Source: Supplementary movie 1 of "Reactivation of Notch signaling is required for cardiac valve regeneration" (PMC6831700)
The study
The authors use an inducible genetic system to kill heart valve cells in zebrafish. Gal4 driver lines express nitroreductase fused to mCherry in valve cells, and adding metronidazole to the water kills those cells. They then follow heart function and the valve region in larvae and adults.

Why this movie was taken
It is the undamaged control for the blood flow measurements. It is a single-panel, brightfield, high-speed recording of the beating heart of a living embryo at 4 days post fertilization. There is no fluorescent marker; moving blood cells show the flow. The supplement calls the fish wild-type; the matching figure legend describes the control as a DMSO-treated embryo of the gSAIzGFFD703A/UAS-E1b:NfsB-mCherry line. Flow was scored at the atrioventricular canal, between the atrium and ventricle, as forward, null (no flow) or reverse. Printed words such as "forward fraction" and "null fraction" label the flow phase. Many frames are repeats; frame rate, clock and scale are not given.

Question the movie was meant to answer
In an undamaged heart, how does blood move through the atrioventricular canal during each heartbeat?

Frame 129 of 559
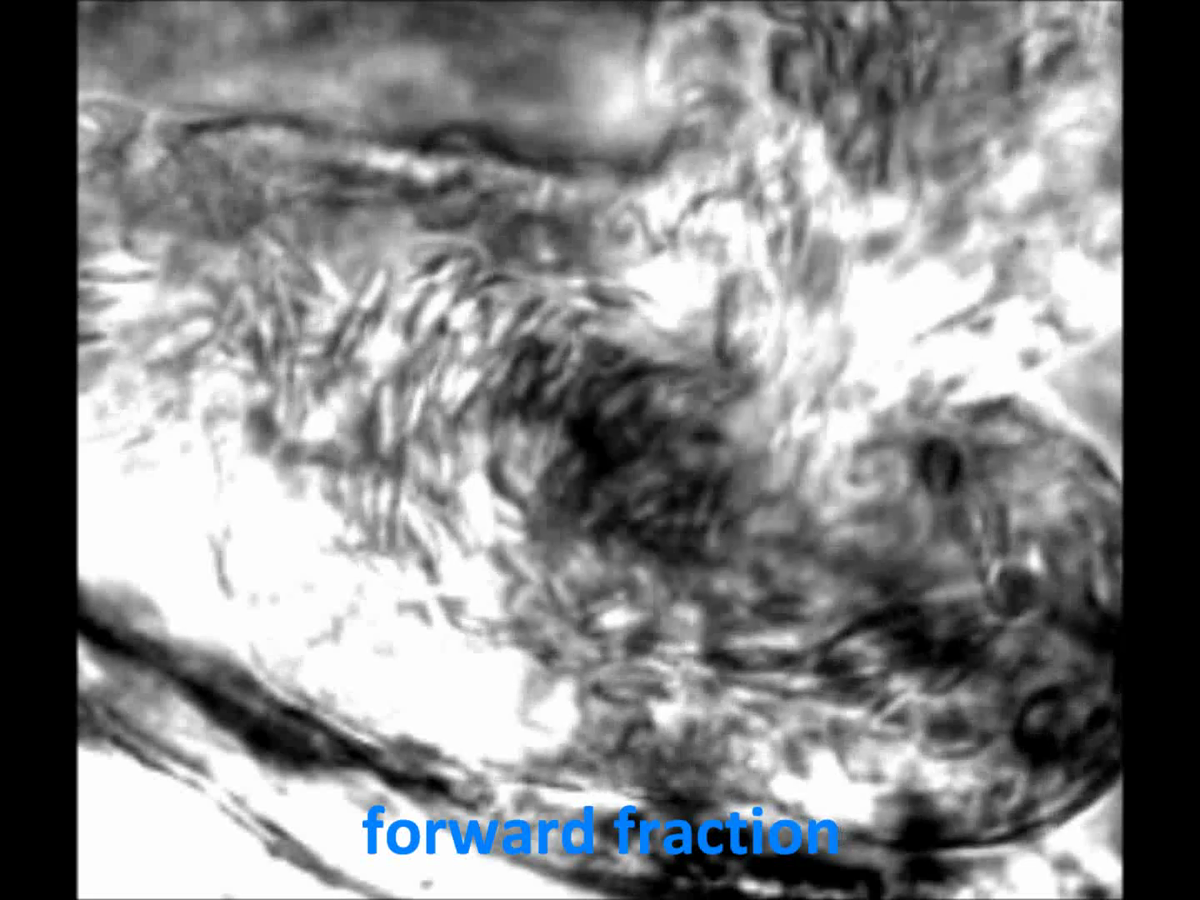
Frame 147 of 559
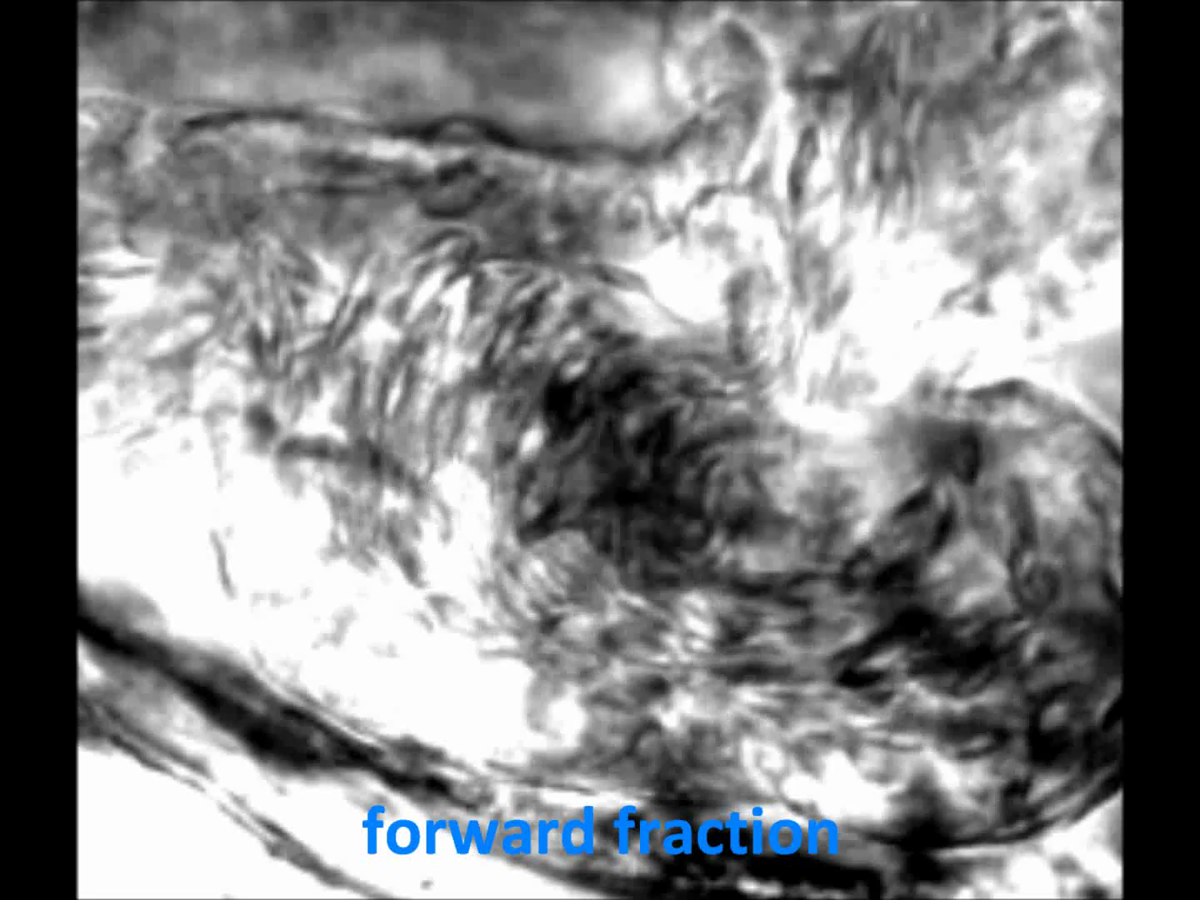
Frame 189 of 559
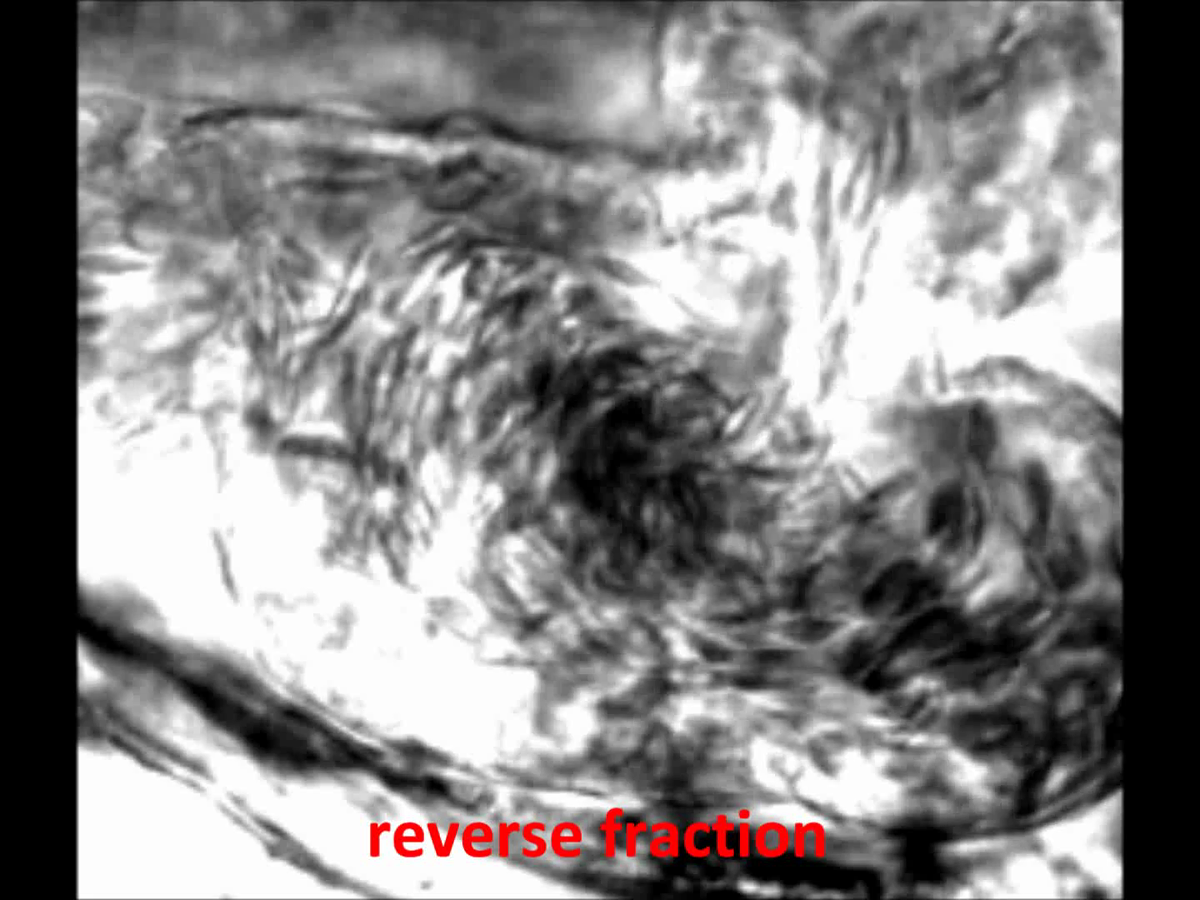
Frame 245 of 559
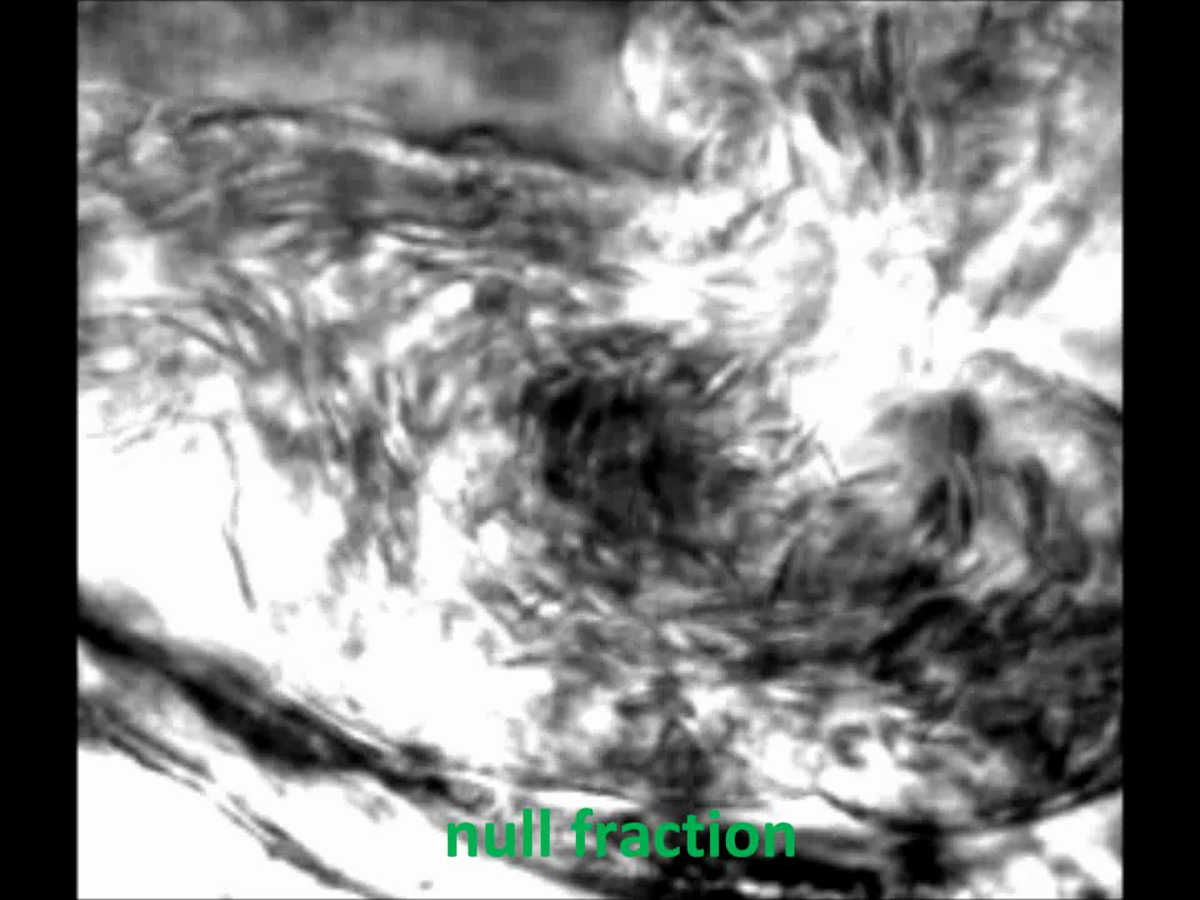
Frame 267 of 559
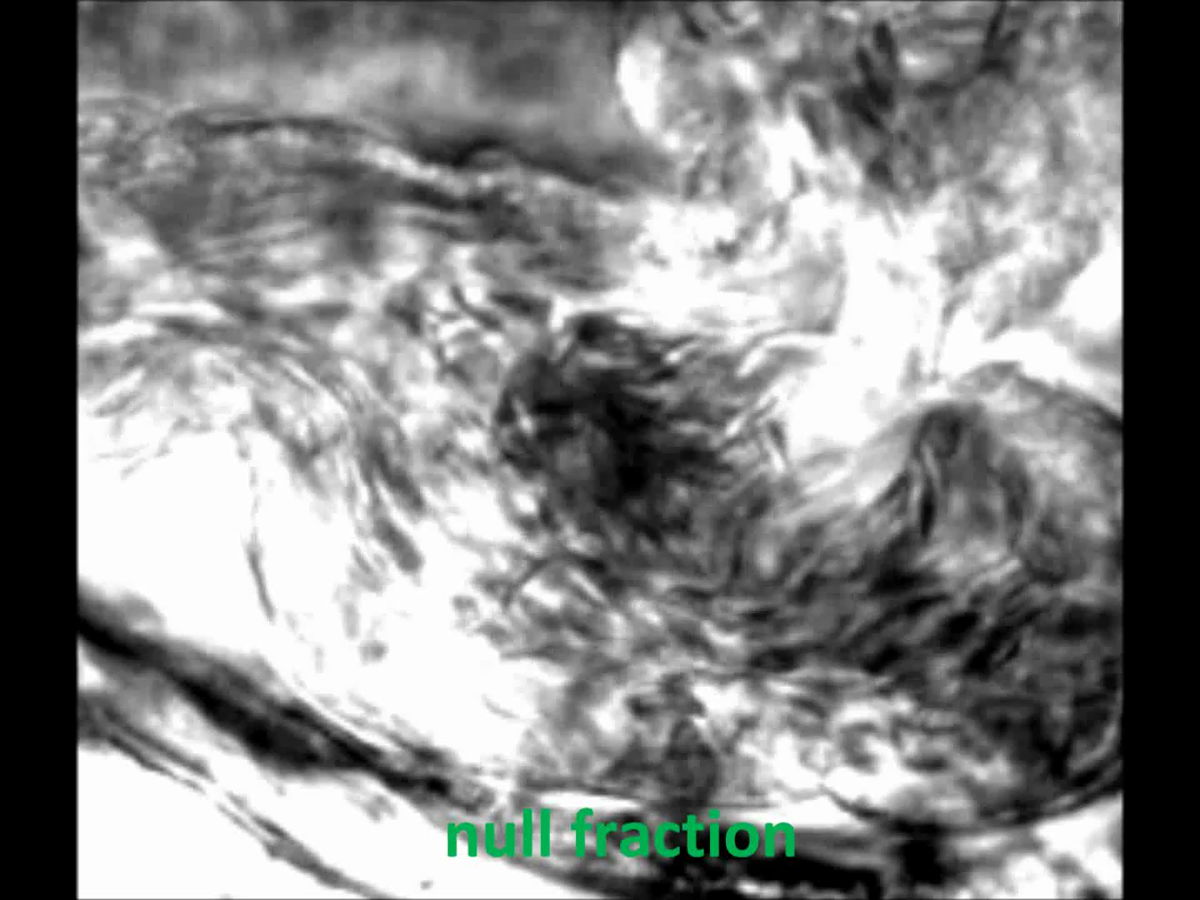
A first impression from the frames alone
The brief reversal seems to return mainly the last inflow, while packed ventricular cells nearby stay out of the canal. Seen: the few elongated cells bridging the canal at 176-192 are drawn into the atrium, leaving a nearly cell-free canal by 208-224. The dense blood just inside the ventricle does not follow as a new column, although it lies close to the opening. Inference: the returned volume may be close to the canal's own contents, as expected when closing leaflets or cushions displace fluid, rather than a sustained leak from the ventricle. This would separate a harmless closing volume from true regurgitation, a difference the reverse-frame fraction alone cannot show. The cell-poor patch at the canal mouth could instead have supplied plasma unseen.

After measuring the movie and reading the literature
Healthy fish valve returns mostly canal blood
In one heartbeat of one healthy 4-day-old zebrafish, the brief backward flow at the valve carried up the few visible blood cells already in the canal, while the packed blood just inside the ventricle stayed still; what pushed or pulled them was not tested.

A valve cannot shut without moving the blood between its leaflets. Where flow is scored only as forward, none or reverse, that closing volume counts the same as a leak. The first reader proposed that the control's short reversal is of the harmless kind. The observation holds in the one beat available; the cause is untested.

The reverse label covers 8 of about 147 distinct images. Blood in the upper canal moved toward the atrium in 8 of 8 steps, while the ventricular end of the canal moved 0 to -2 pixels in 7 of 8; the eighth failed. A column pushed from below would move together; this one is pulled apart. Packed ventricular blood at the mouth stayed within one pixel in 8 of 8 steps, although the same template moved 7-16 pixels in 3 of 3 filling steps. It moved toward the canal only after the null label began.

In the one ablated heart the pool moved toward the canal in 10 of 10 steps, and its tracks turn within an image or two of the canal cells. Match scores are moderate, no single cell was followed across, and later steps there show little canal motion. This is one heart against one heart; no second control was usable.

Is the leaflet the pump? A dark left edge, which I read as leaflet or cushion, advances 24-32 pixels during the reversal at 2 of 3 rows, but 5 pixels at the third, and travels further under the null label, when canal templates also creep upward. Atrial suction predicts the same stretched column and was not separated. Much of the canal is saturated, so plasma could pass unseen; the stillness of cells beside the clear patch argues against a strong in-plane stream only. Returned volume was not measured. I therefore put closure displacement at about 0.55.

The source paper plots the brief control reversal as a time fraction (Fig. 1E, Supplementary Fig. 3: about 3%, against 16% after ablation), without saying, in the passages read, where the blood came from. The nearest known work simulates a small residual backflow at 110-120 hpf; earlier work defines the fraction, and closure backflow is called physiologic in biologic adult valves. What is left is a modest new case: in this beat the ventricular pool lags the canal. More control hearts, a plasma tracer and three-dimensional cell tracking would decide whether that separates closure from leak.

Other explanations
1. Cell-free plasma drawn from the ventricular mouth. For: bright patch at x~830-870, y~400-440; lower canal 64% saturated. Against: cells beside the patch barely move in 7 of 8 steps. Not excluded, especially off-plane. About 0.18.

2. Atrial relaxation pulling blood back, with closure passive. For: atrial-mouth blood moves up in 7 of 8 reverse steps, and the column stretches from its atrial end, which suction also predicts. Against: wall edge advances in the same frames at 2 of 3 rows. Atrial wall motion was not measured. About 0.18 as main driver; likely contributes.

3. Optical or sampling artefact (focus, saturation, repeats). Against: repeats removed, control region 0 px, elongated cells followed by eye into the atrium. About 0.05.

4. True leak of packed ventricular blood in the reverse frames. Against: pool edge still in 8 of 8 steps. About 0.04.

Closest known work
Nearest: PMC3751826 (passages opened): zebrafish simulation; canal backflow shrinks as the valve forms but is reduced rather than absent at 110-120 hpf. Same: small residual reversal in a valved heart. Differs: model flow; no closure versus leak split in the passages read.

PMC2773122 (passages opened): defines retrograde flow fraction at 36-58 hpf; timing only in what I read.

PMC8284633 (passages opened): tracks blood cells and notes flow reversal across valves at 3 dpf; method for a decisive test.

PMC3000835 (passages opened): small closure or leakage backflow is physiologic in biologic valves; same concept, adult prosthesis.

PMC13025464 (passage opened): cushions effectively prevent retrograde flow soon after about 50 hpf.

Left as new: only the observation, in one beat, that the ventricular pool lags the canal reversal. Ten searches at most were allowed, and matched titles and abstracts only.

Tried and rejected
Dense optical flow gave no output. Template tracking failed at step 184-188 in the middle and lower canal. In movie 2 canal and mouth templates were unreliable in fast frames (scores near 0.5), and later in its first reverse phase (about 229-281) they moved near 0 while the pool crept; its left-ventricle template moved the other way (+2 to +8 px) in several steps. In its second reverse phase (443-556) the steps printed, to 521, moved only 0-2 px, so strong visible return was not measured there. Wall edge at y 280 and 300 was lost or confused by cells. Not run: individual tracking of all canal cells, atrial wall motion, volume balance.

